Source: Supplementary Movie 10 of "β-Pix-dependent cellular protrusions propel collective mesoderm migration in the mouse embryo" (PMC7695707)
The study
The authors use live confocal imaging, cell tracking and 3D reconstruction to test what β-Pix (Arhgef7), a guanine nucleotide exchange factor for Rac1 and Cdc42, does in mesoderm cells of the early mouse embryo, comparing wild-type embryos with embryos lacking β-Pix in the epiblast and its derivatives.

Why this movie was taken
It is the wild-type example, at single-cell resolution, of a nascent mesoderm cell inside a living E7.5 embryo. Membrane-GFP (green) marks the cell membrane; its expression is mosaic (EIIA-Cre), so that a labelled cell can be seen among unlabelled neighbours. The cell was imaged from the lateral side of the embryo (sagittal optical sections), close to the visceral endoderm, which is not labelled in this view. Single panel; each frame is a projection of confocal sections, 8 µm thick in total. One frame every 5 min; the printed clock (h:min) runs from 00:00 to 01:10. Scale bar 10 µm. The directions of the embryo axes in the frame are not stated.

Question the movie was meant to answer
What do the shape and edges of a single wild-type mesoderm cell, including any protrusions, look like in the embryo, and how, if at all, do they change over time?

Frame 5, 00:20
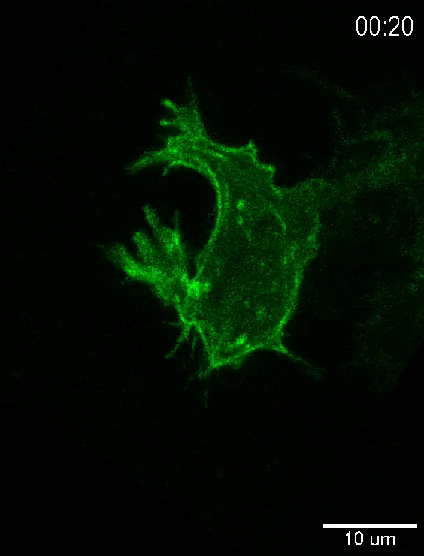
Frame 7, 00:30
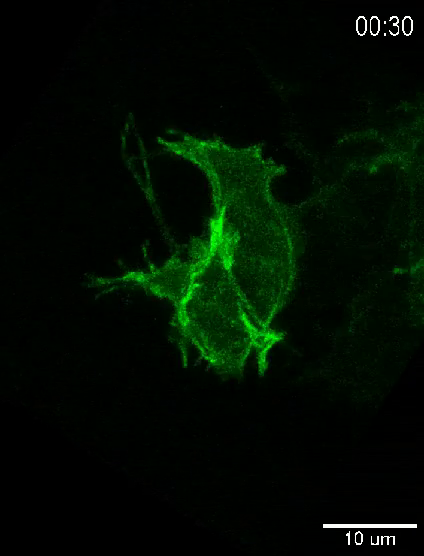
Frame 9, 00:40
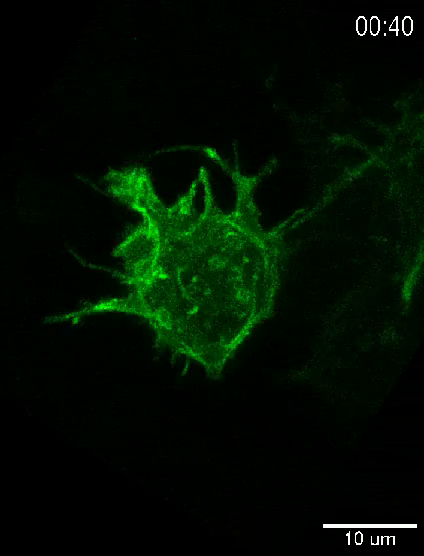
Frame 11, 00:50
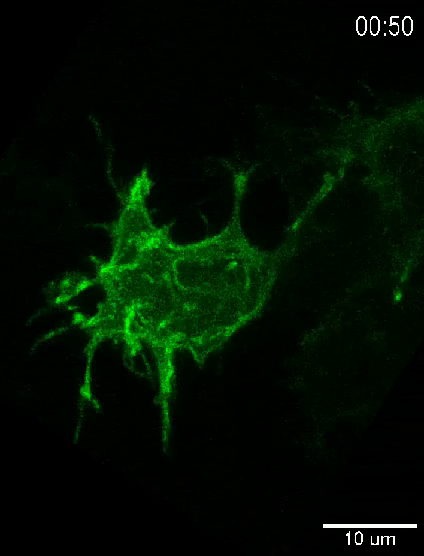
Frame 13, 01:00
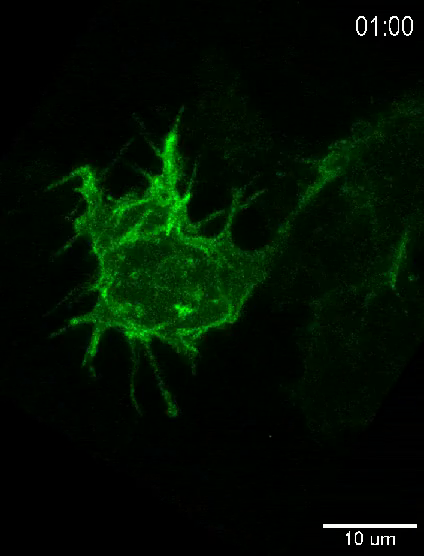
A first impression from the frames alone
The rear link may be rebuilt by a new protrusion, not simply left behind as a retraction fibre. Seen: by 00:30 the broad rear band has faded to a faint strand. At 00:35 the same shoulder bears a short, brighter, forked or looped process a few micrometres long, clearly ending short of the neighbour. At 00:40 a sharp strand about 14 µm long spans the gap, and at 00:45 it ends in a swelling close to the dim membrane. A pure retraction fibre should thin or break, not become brighter and better defined after fading. Inference: the cell, or its neighbour, may have actively re-extended a contact backward, which would be re-connection between mesoderm cells. This qualifies my earlier reading that one link persisted throughout. A fibre moving into the 8 µm slab could give the same sequence.

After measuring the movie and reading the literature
A rear cell link thins, persists, then brightens
In one filmed mouse mesoderm cell, the broad band joining it to a dim membrane behind it thins to a faint thread that can still be traced across most or all of the gap and later brightens, so the movie gives no good evidence that the link broke and was rebuilt.

What cannot be tested comes first. This is one link in one cell. Without a z-stack, a second colour or an actin marker, neither the owner of the thread nor the cause of its brightening can be settled.

The time course of brightness is as the reader described. The broad band narrows to a faint strand at 00:30, a forked process stands on the shoulder at 00:35, a sharp strand about 14 µm long spans the gap at 00:40, and a swelling lies near its far end at 00:45. Strand signal per µm rises from 11 in frame 7 to 21, 25, 30 and 40. The neighbour area stays level, so this is not a global change.

The step that carried the inference does not hold. In frame 8 a dim thread continues from the fork to the neighbour's membrane: 4 of 4 windows past the fork score 14.9-22.5, against a null 95th percentile of 8.2. When I cut 1 or 2 µm gaps into this stretch, the score fell in 16 of 16 placements each, though a few cut versions still passed the null threshold. In frame 7 the strand is traceable in 6 of 6 windows from 3.8 µm on, but the weakest window is no stronger than some 1 µm cuts gave. A gap of 2 µm or more there is unlikely; a smaller or brief one is not excluded. In frame 10 the last window before the neighbour scored low, so contact is unproven there.

The best-supported account is one link drawn out as the cell moved off, which later gained membrane or came better into the slab (about 62%). Its ends are bright while the middle fills gradually, and no advancing tip is seen. A filopodium growing along the link is a fair rival (22%), since prongs 3-5 µm long do appear. A break and rebuild is less likely (10%).

It repeats in 0 of 3 other movies, none a fair test: movie 8 has all cells labelled, movie 1 is too coarse, movie 11 is a mutant.

The paper's Fig. 4h appears to show this cell up to 0:10, with the band unmarked; Figs 5, 6 and Supplementary Fig. 3 do not treat this event. Filopodia linking neighbours are in its text. Neural crest contacts that are sustained, broken and re-established and contact between mouse mesoderm protrusions are in print. What is left is an unexplained brightening in one thread.

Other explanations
1. A new filopodium grows along a link that did not break: about 22%. For: prongs 3-5 µm long in frame 8, two parallel lines over about 3.5 µm in frame 9, signal per µm doubling by frame 8. Against: in frame 9 the second prong still stops near 3.5 µm; no advancing tip; the two lines could be the edges of a narrowing sheet.
2. The link broke and was rebuilt (the reader's reading): about 10%. For: weakest window in frame 7, compatible with a break of about 1 µm; 5-min sampling could hide a short break. Against: dim thread beyond the fork in frame 8. Count: 0 demonstrated breaks in 1 link.
3. Only drift of a fibre in and out of the slab: about 6%. A global change is unlikely (neighbour area 24.3, 23.3, 22.9, 23.8 in frames 7-10); local z movement is untested and may contribute to the leading explanation.

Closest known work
Nearest opened: PMC3367809 (opened at passages), a modelling paper that summarises chick neural crest observations: filopodial contacts are sustained, broken and re-established, and filopodia sometimes lengthen or shorten between two linked cells as one moves. Same general behaviour; different cells and species. PMC6450669 (opened at passages): mosaic membrane-GFP mouse mesoderm; contact between protrusions in most neighbouring pairs, most cells stay in contact after collision; no single rear link followed in the passages read. PMC7695707 (source, opened in part): links between neighbours noted, this time course not described. PMC9786993 (not opened, listing only): retraction fibres left by migrating cells bear swellings. Left as new: only the brightening of one thread in one mouse mesoderm cell, cause unknown.

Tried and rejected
First null (shifted paths) ran through bright cell body; discarded. Connection-threshold test looked clear (18.4 and 23.5 in frames 7 and 8 against at most 11.6 in dark corridors) but missed artificial gaps; not used for frames 6-8. Windowed contrast with a null from parallel paths was then checked with artificial gaps: sensitive in frames 7, 8, 9 and 10, poor in frames 6 and 11. The null paths sample only the dark lower side of the strand, so they may understate background texture above it. Endpoints were hand-placed; lengths are good to about 1 µm.

